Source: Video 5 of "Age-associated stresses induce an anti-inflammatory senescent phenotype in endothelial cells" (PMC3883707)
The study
The authors expose cultured human endothelial cells to stresses linked to ageing (hydrogen peroxide, altered flow, low oxygen) and examine, cell by cell, senescence and the response to an inflammatory stimulus.

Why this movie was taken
It belongs to the tests of cells kept under low shear stress. Human umbilical vein endothelial cells (HUVECs) in an Ibidi flow slide were exposed to flow at 4 dyne/cm2 for 24 h (the main text says 2 dyne/cm2 for 48 h), then treated with TNFα (5 ng/ml, 5 h). Purified human neutrophils were then flowed across the monolayer; the methods give a final shear of 4 dyne/cm2. Single transmitted-light view, with no fluorescent marker described. The red outline marks a cell the authors call senescent. Taken at 1 frame/s, 81 frames. Scale bar 100 µm.

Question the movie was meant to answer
How do flowing neutrophils interact with the outlined senescent cell, compared with the endothelial cells around it?

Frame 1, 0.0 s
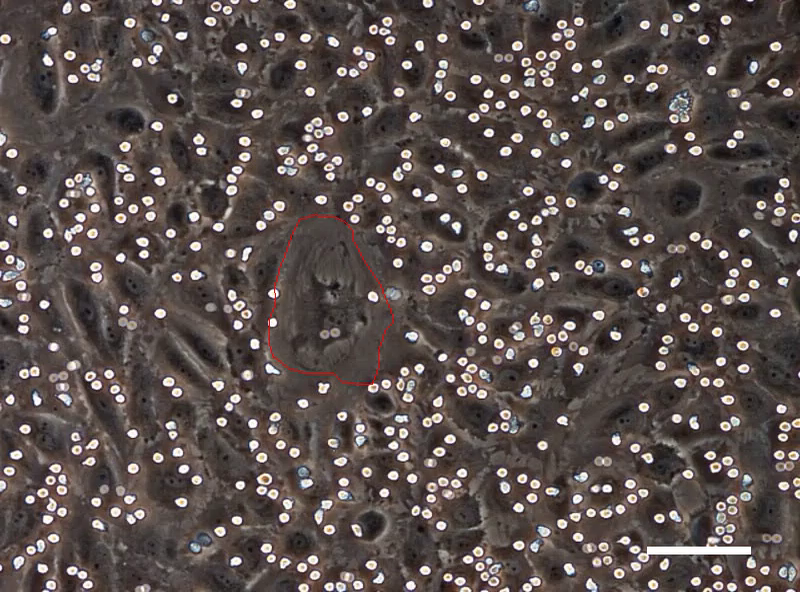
TNFα-activated endothelium is capturing neutrophils from flow, but the outlined senescent cell carries far fewer than its surroundings. In inflamed vessels, TNFα makes endothelial cells display E-selectin, which tethers and rolls neutrophils, along with ICAM-1 and chemokines that let activated β2 integrins lock them in place. Arrested neutrophils then flatten, crawl and may squeeze beneath the monolayer.

Here, hundreds of neutrophils already lie over the HUVECs. Most are round and phase-bright, as expected for cells on the upper surface that have not spread. Others are irregular, so they have probably begun to polarise and crawl, and a few flat, phase-dark ones may already be under the endothelium. Faint paired images probably show one cell caught at two positions, so some neutrophils are likely still rolling or passing.

The outlined cell is spread over roughly 120 by 160 µm, much larger than most neighbours, with fibrous-looking cytoplasm consistent with senescence. One bright neutrophil sits just inside its margin, two straddle the opposite border, and a faint pair lies over its centre; an equal area of the surrounding monolayer typically carries about 20. The experiment asks whether this cell is poor at capturing neutrophils or fails to hold them; one frame cannot separate these, nor exclude chance local delivery.

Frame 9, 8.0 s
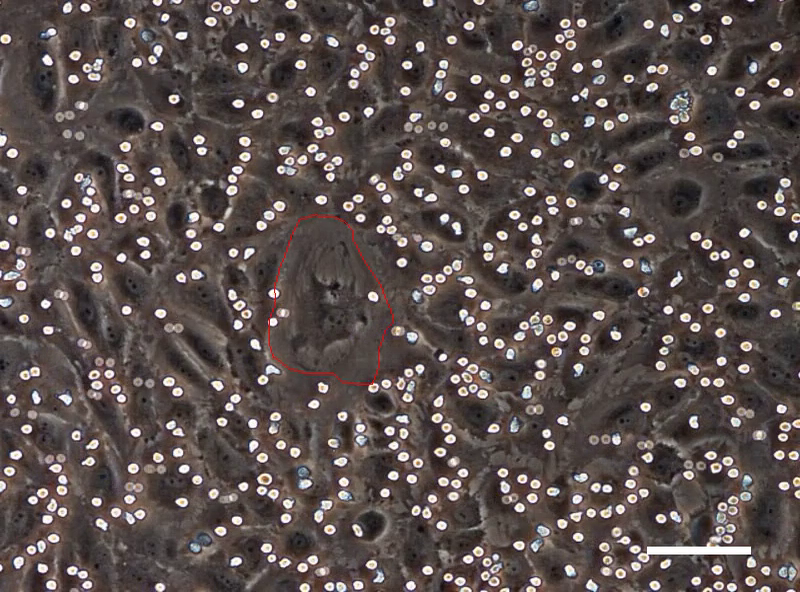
A neutrophil is rolling across the senescent cell in stop-and-go steps and leaves without arresting. The faint pair over its centre was one cell, blended from two positions; it resolves into a single bright neutrophil at about 3 s, when it nearly stalls for a second, then lets go at 10 to 17 µm/s and passes the downstream margin by about 6 s. Its mean over the cell is about 10 µm/s. A free cell near the wall at this shear should travel far faster, so short-lived bonds are probably braking it, most likely through E-selectin. By 8 s another roller has come in over the upstream border, at about 3 µm/s.

The senescent cell therefore still supports rolling, and the neutrophil inside its downstream edge has not moved, so it can also hold one. Its sparse load may mean rollers there seldom meet enough chemokine or ICAM-1 for integrins to lock. Just beyond the margin the same roller slows to about 3 to 5 µm/s, a first hint that the neighbour is stickier, while most neutrophils on surrounding endothelium stay arrested. One completed crossing cannot establish an arrest defect, though it weakens lack of delivery as the sole explanation.

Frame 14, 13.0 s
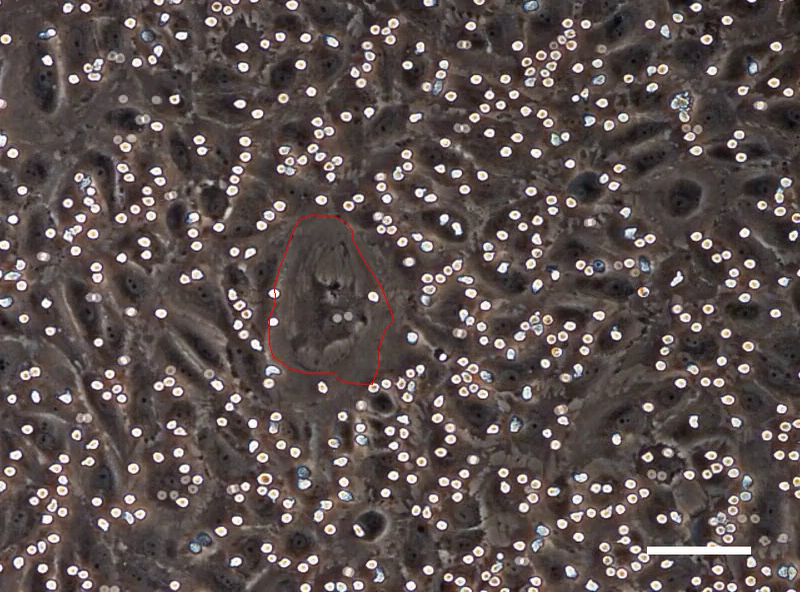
A second neutrophil is rolling across the senescent cell, again without arresting. It travels from the upstream border to the cell's centre, about 57 µm in 5 s, at a fairly even 10 to 14 µm/s. That is slightly faster than the first roller, with no pause at one-second sampling. The first has left the downstream border.

Steady slow travel suggests selectin bonds form and break continuously without enough integrin activation to stop the cell, though weak or sparse selectin bonding could also explain it. The senescent surface can still anchor neutrophils: the one inside its downstream margin and two on its upstream border stay put under the same flow.

Normal-looking endothelium just upstream also lets a neutrophil roll, at roughly 15 to 20 µm/s before it slows beside attached cells near the border. Fast rolling is therefore not unique to the senescent cell. The contrast remains in accumulated arrest, and two rollers are too few to measure its probability.

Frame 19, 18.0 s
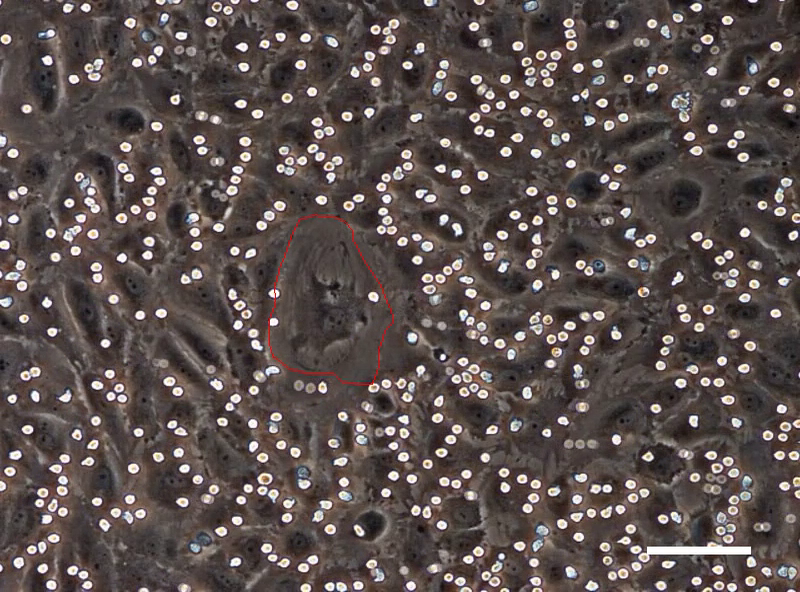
The senescent cell has let its second roller go, while ordinary endothelium just upstream slows two neutrophils to a creep. The roller, near the cell's centre at 13 s, leaps about 45 µm within a second at 14 to 15 s and lands at the downstream margin, as though few bonds held it over that stretch. It brakes to about 4 µm/s as it meets the neighbouring cell, then rolls on at about 12 to 14 µm/s. This fits selectin-type braking without enough integrin locking. The three neutrophils held inside or on the senescent border stay put.

Upstream, one neutrophil has advanced at only 1 to 2 µm/s since 13 s, and another, arriving lower down beside attached cells, slows to a few µm/s by 18 s. Such braking fits dense selectin bonds or chemokine-driven integrin activation on ICAM-1, although creeping is not firm arrest.

Capture on neighbours is reversible too: a neutrophil nearly stationary just outside the senescent cell's border at 13 to 14 s lets go and rolls along that border at about 12 µm/s. Two strongly braked neutrophils against two non-stopping crossings is suggestive, not yet a rate.

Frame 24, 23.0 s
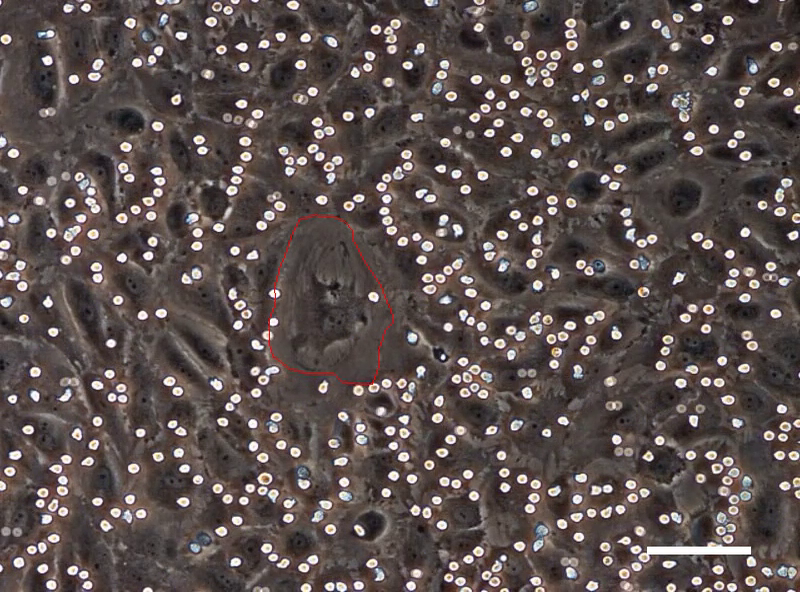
Ordinary endothelium now grips the second crosser, a neutrophil the senescent cell did not hold. About 50 µm beyond the downstream margin it slows sharply by 19 to 20 s and then creeps at about 1 µm/s as a single sharp cell. Denser selectin bonds or early integrin engagement on the neighbour could do this; firm arrest is unproven.

No roller completes a crossing of the senescent cell in this interval. The neutrophil inside its downstream margin and the two on its upstream border stay put, so whatever adhesion holds them withstands the flow. One of the neutrophils slowed upstream slips forward at 20 to 21 s and reaches the upstream border by 23 s. The one rolling along the outside of its border has travelled about 50 µm and now lies as a single sharp image near attached cells.

Farther downstream, ordinary endothelium also supports non-stopping contacts. Two neutrophils roll there at about 5 to 6 µm/s and another at about 9 µm/s. A fourth sits still at 18 to 19 s, then creeps and speeds up to roughly 15 µm/s, so its bonds gave way before integrin adhesion stabilised. Transient capture is therefore not peculiar to senescence.

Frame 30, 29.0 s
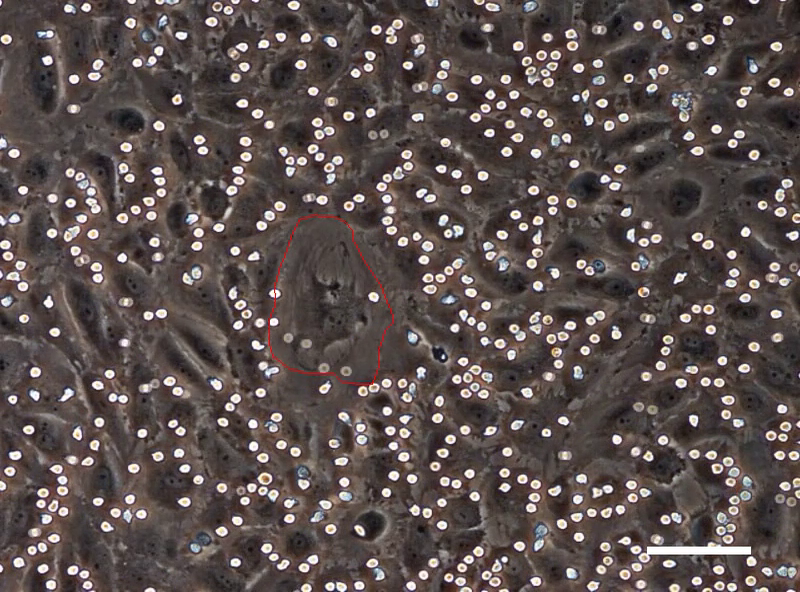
Two more neutrophils are rolling across the senescent cell without stopping so far, and both had been held back upstream first. One reached its upstream border by 23 s, creeps there at 1 to 2 µm/s until about 28 s, then lets go into the cell body at about 15 µm/s. The other had lain nearly still beside attached cells just outside the border; it releases at about 26 s and crosses the lower part of the cell at roughly 16 to 21 µm/s. Rollers thus speed up on passing from ordinary endothelium onto the senescent surface, which fits short-lived selectin bonds with too little integrin engagement to stop them, or simply weaker selectin bonding. The three held neutrophils have not moved.

On ordinary endothelium beyond the senescent cell, the second crosser still creeps at about 1 µm/s. Farther downstream, one neutrophil nearly still at 23 to 24 s slips about 15 µm and then settles to about 5 µm/s, and another creeps at about 4 µm/s before jumping about 12 µm near 29 s. Such stop-and-go motion suggests uneven bond or ligand density, so the difference is one of degree. Both new rollers could still stop before leaving the senescent cell.

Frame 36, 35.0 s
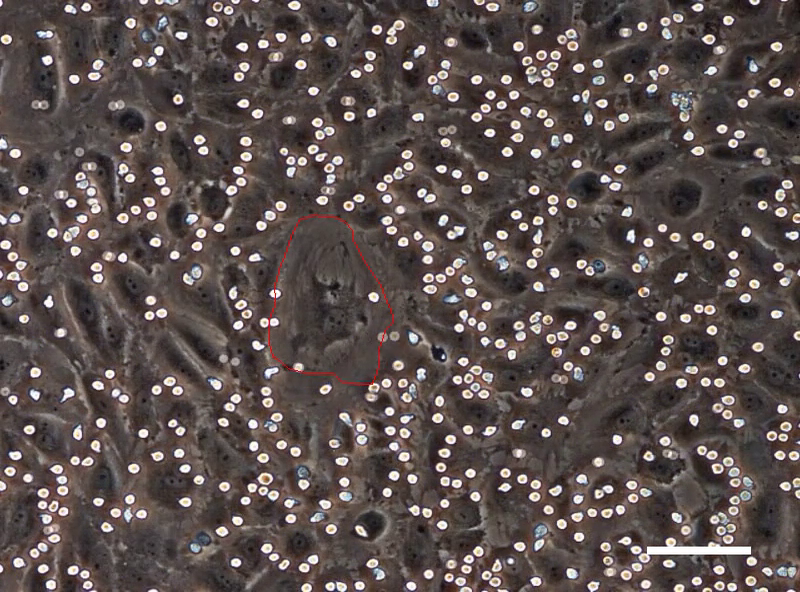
The senescent cell has now let four tracked rollers cross without arrest. The upper one covers about 85 µm in 6 s (mean about 14 µm/s), brakes to 8 to 10 µm/s near the cell's centre, speeds up, and is passing the downstream margin at 35 s. That braking suggests local bonds that gave way before integrins locked. The lower roller left at about 30 s, and the neighbouring endothelial cell has since slowed it to about 1 µm/s some 15 µm beyond the margin. The second crosser also still creeps farther along. The same neutrophils can therefore be strongly gripped, so the senescent surface is probably what failed to stop them.

The senescent cell is not wholly non-adhesive: its three held neutrophils stay put, and a newcomer at its lower upstream border, released from beside the adjacent cluster, has slowed to roughly 5 µm/s and might stop.

Farther downstream, ordinary endothelium halts one slow roller from about 32 s onward, and another slows from about 7 to 3 µm/s. However, a third keeps rolling at 10 to 23 µm/s, so neighbours arrest only some rollers too.

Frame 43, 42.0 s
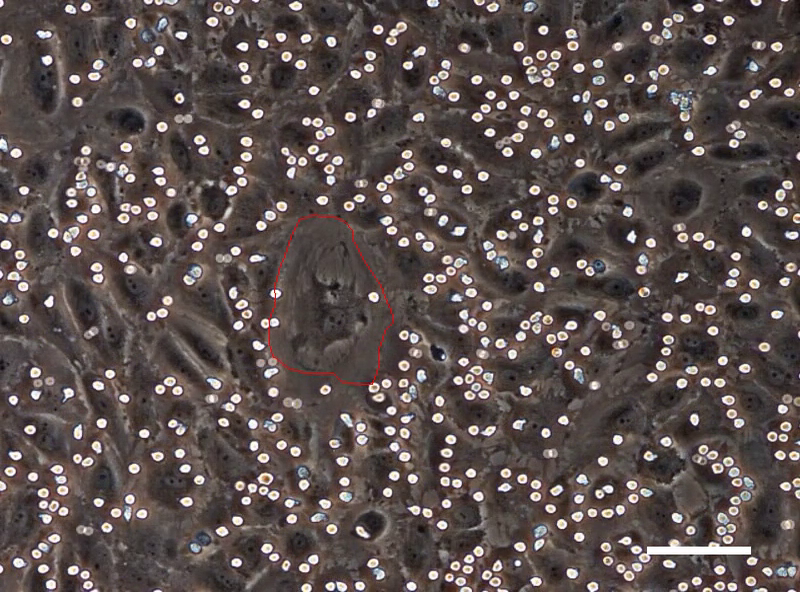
The senescent cell lets a fifth tracked neutrophil cross without arrest. The newcomer at its lower upstream border slows to about 2 µm/s at 35 to 36 s, slips about 20 µm, then leaps nearly 60 µm to the downstream margin between about 37 and 38 s. One neutrophil vanishes as one appears at the margin, so they are almost certainly the same cell. Its bonds near the upstream edge broke before integrins locked, and few seem to have replaced them. Past the margin it slows to about 7 µm/s. The three long-held cells stay put.

Ordinary endothelium grips earlier crossers more firmly. The upper roller is nearly still about 15 µm beyond the margin from 38 s, the lower one creeps close by at 1 µm/s or less, and the second crosser still creeps farther along. None is proven to be firmly arrested, but each is held far more strongly than it was on the senescent cell.

Upstream, ordinary endothelium brakes rollers without stopping them all: two average 4 to 5 µm/s, and a third creeps before leaping roughly 20 µm near 41 s. One slow roller is now reaching the senescent border, giving a fresh test of capture.

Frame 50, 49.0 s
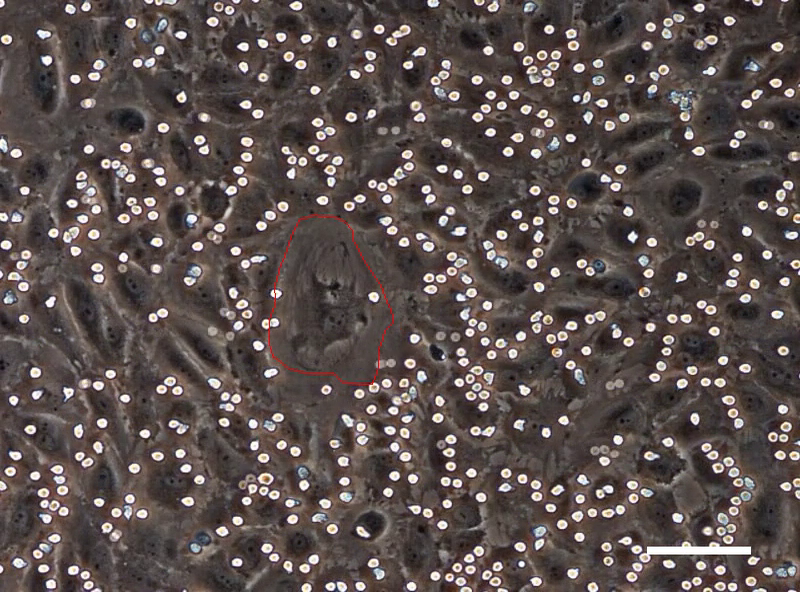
The senescent cell lets a sixth tracked neutrophil roll across without arrest. The roller that reached its upstream border at 42 s crosses the lower cell body and is just past the downstream margin at 49 s, covering about 115 µm at a mean of 16 µm/s. It slows to roughly 7 µm/s partway, speeds up to over 20 µm/s, then brakes to about 10 µm/s at the margin. Brief braking suggests selectin bonds that fail before integrins engage, and the slowing at the edge may mean the neighbour is stickier. The three held neutrophils stay put.

Ordinary endothelium beyond the margin still holds earlier crossers, reversibly. The third, nearly still since 38 s, lets go at about 48 s and jumps about 35 µm, so that grip lasted some 10 s. The fourth and the second keep creeping at about 1 µm/s or less. The fifth rolls on and at 45 to 46 s passes over part of a phase-dark cell, which is therefore lying flat, perhaps beneath the endothelium.

Just outside the senescent cell, another neutrophil, probably released from the upstream cluster, now lies sharp and nearly still. Two more rollers are approaching from upstream.

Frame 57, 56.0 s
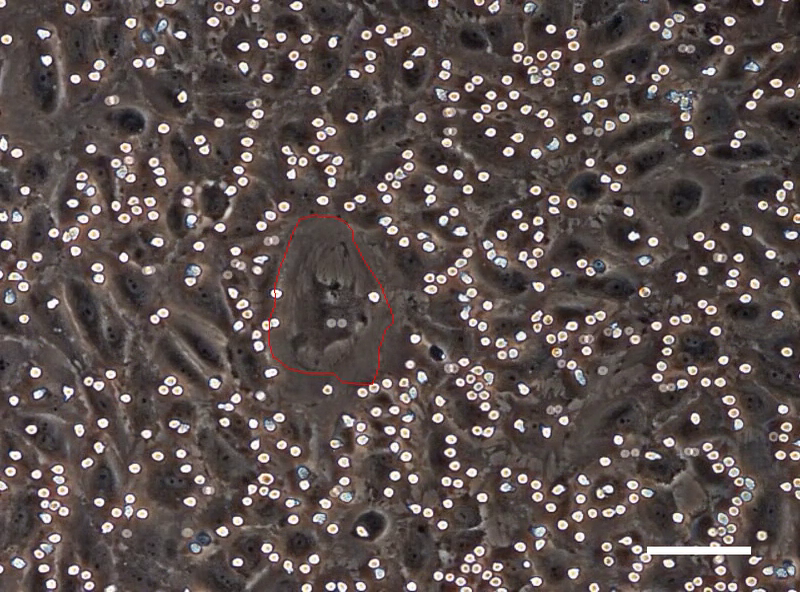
The senescent cell admits a seventh tracked roller and brakes it without stopping it. The neutrophil, probably one of the two approaching at 49 s, reaches the upstream border beside a held cell, then leaps almost 40 µm in about a second. Near the cell's centre it rolls at only 8 to 10 µm/s, so bonds, probably selectin, form there after a stretch with few or none. It could still arrest. The three held neutrophils stay put.

Ordinary endothelium just beyond the downstream margin grips the sixth crosser much harder: it slows through about 3 µm/s and by 54 to 56 s creeps at about 1 µm/s. That hold can fail, however. The fourth crosser, close by for some 17 s, lets go at about 50 s and rolls off at about 5 to 11 µm/s. The second lets go at about the same time, after some 30 s, just as the third rolls up to it; a collision may have dislodged it.

Upstream, a roller slows from about 10 to 6 µm/s just short of the senescent border, another slows beside attached cells, and a further one has apparently settled there. Graded, reversible braking is thus common on the neighbours.

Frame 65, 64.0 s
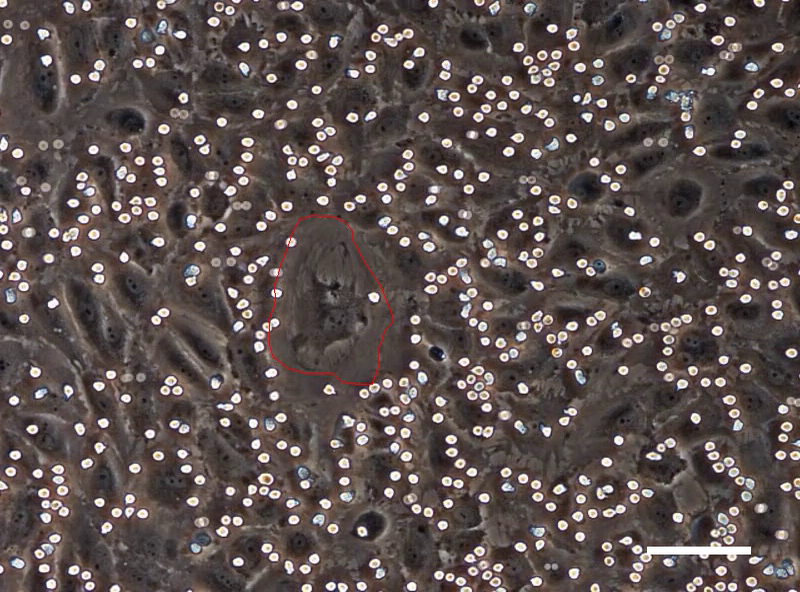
The senescent cell nearly stops its seventh tracked roller, then releases it. The neutrophil slows to only a few µm/s by 59 to 60 s near the held cell inside the downstream margin, then jumps roughly 30 µm to that margin by 61 s. Bonds, probably selectin with perhaps some integrin, gave way before locking. A sharp neutrophil about 20 µm beyond the margin at 63 to 64 s is the same cell, briefly stopped by the neighbour. Close to it the sixth crosser still creeps at under 1 µm/s, so ordinary endothelium has now held that cell for about 10 s, longer than any tracked roller has paused in the senescent cell's interior. The three held neutrophils stay put.

The upstream border gains a possible new attachment: a roller slows from about 5 to 2 µm/s and now lies sharp on the boundary, while another creeps up just above a held cell. Either endothelial cell could be gripping them.

Neighbouring endothelium also loses captures. Upstream, a nearly still neutrophil releases after 57 s and rolls about 50 µm, so reversible braking is common to both surfaces.

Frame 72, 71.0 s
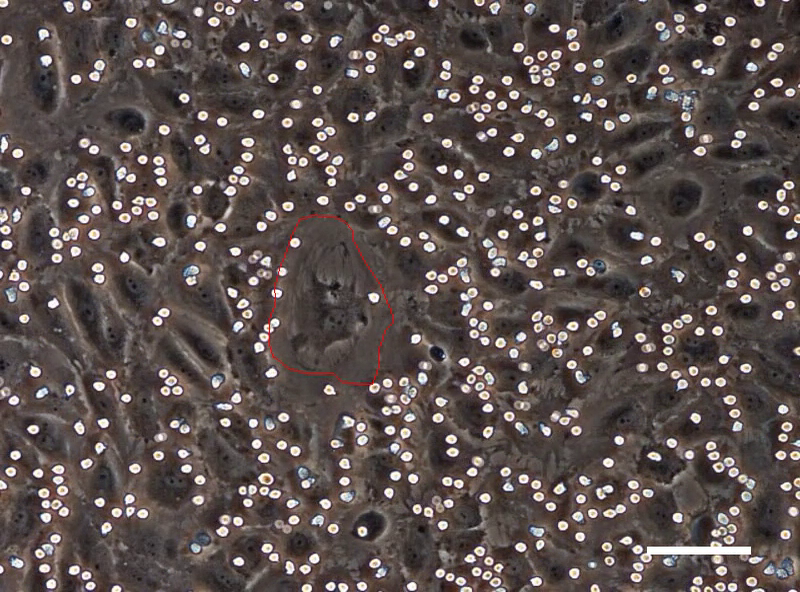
The seventh crosser's pause beyond the senescent cell proves temporary. The neutrophil lets go by 65 s, jumps about 25 to 30 µm, then slows to roughly 3 to 7 µm/s among attached cells on ordinary endothelium. Renewed slowing fits denser selectin bonds or early integrin engagement, but it has not clearly arrested. Its first stop, about 2 s long, therefore cannot count as a stable capture by the neighbour. The sixth crosser, by contrast, has advanced only about 1 µm/s there throughout this interval.

At the upstream border, the two recent arrivals advance only about 4 to 5 µm in 7 s, well below 1 µm/s, and now lie just inside the outline. That is far slower than any tracked crosser's mean speed, so the senescent cell's edge can probably grip neutrophils strongly. Very slow rolling, early integrin engagement or adhesion still shared with the neighbour could explain it. The three held cells stay put, and no new roller is seen crossing the interior.

Just outside the senescent cell, a neutrophil on adjacent endothelium releases at about 65 s and rolls away, another reversible capture outside it.

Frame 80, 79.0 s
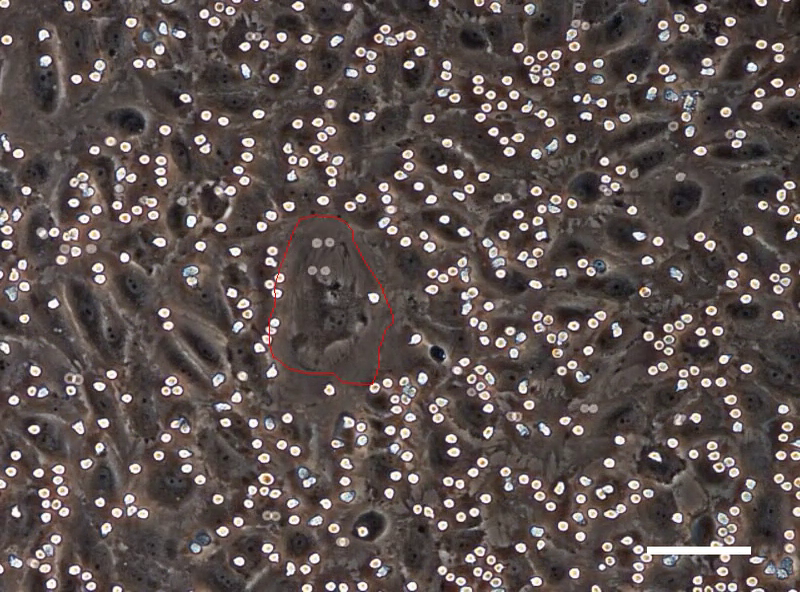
The senescent cell releases both neutrophils that its upstream edge had been gripping, and they become its eighth and ninth tracked rollers. The lower one lets go at about 76 s, a second after another neutrophil rolls up against it, so a collision may have helped. The upper one follows at about 77 s. By 79 s both are near the middle of the upper cell body, having sped up from 7 to 8 µm/s to about 12 µm/s. Each had crept inside or on the border for over 10 s, so the edge can grip, but those bonds, probably selectin with little locked integrin, were reversible. The neutrophil inside the downstream margin and the two long-held border cells stay, and the newcomer has taken the vacated place.

Ordinary endothelium also loses one: beyond the downstream margin the sixth crosser, nearly still for about 16 s, slips loose from about 72 s and rolls at about 4 to 5 µm/s. Upstream, another neutrophil slips about 8 to 10 µm near 75 s and is re-gripped.

Seven tracked crossings have ended without arrest on the senescent cell, and these two remain unresolved. With its sparse load, that favours poor conversion of rolling into stable adhesion, but release from neighbours and a single outlined cell limit the comparison.

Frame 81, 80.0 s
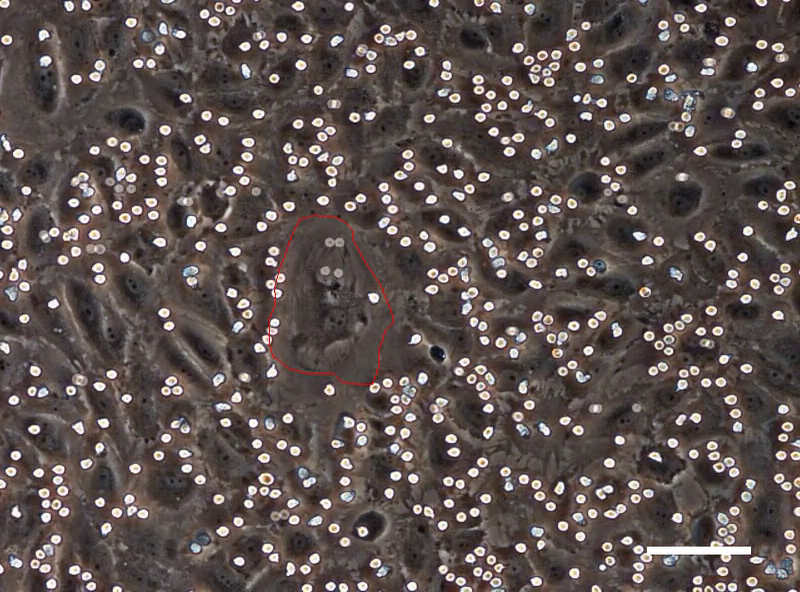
The senescent cell is still carrying its eighth and ninth rollers, and neither has arrested when the movie ends. The upper one slows from about 13 to 9 µm/s, while the lower keeps about 12 µm/s. Both speeds fit selectin bonds forming and breaking without enough integrin locking to stop them. They have yet to reach the downstream margin, so the tally stays at seven completed crossings and two unresolved. The neutrophil inside that margin and those along the upstream border have not moved.

Ordinary endothelium still brakes and releases neutrophils too. Upstream, one roller slows from about 16 to 9 µm/s, while another probably lets go beside an attached cell and jumps roughly 35 µm.

Overall, the senescent cell captures and brakes rollers but rarely retains them. Weak chemokine or ICAM-1 presentation is a plausible cause, as is weaker selectin bonding; neither is measured here, and this single cell cannot show that senescence is responsible.

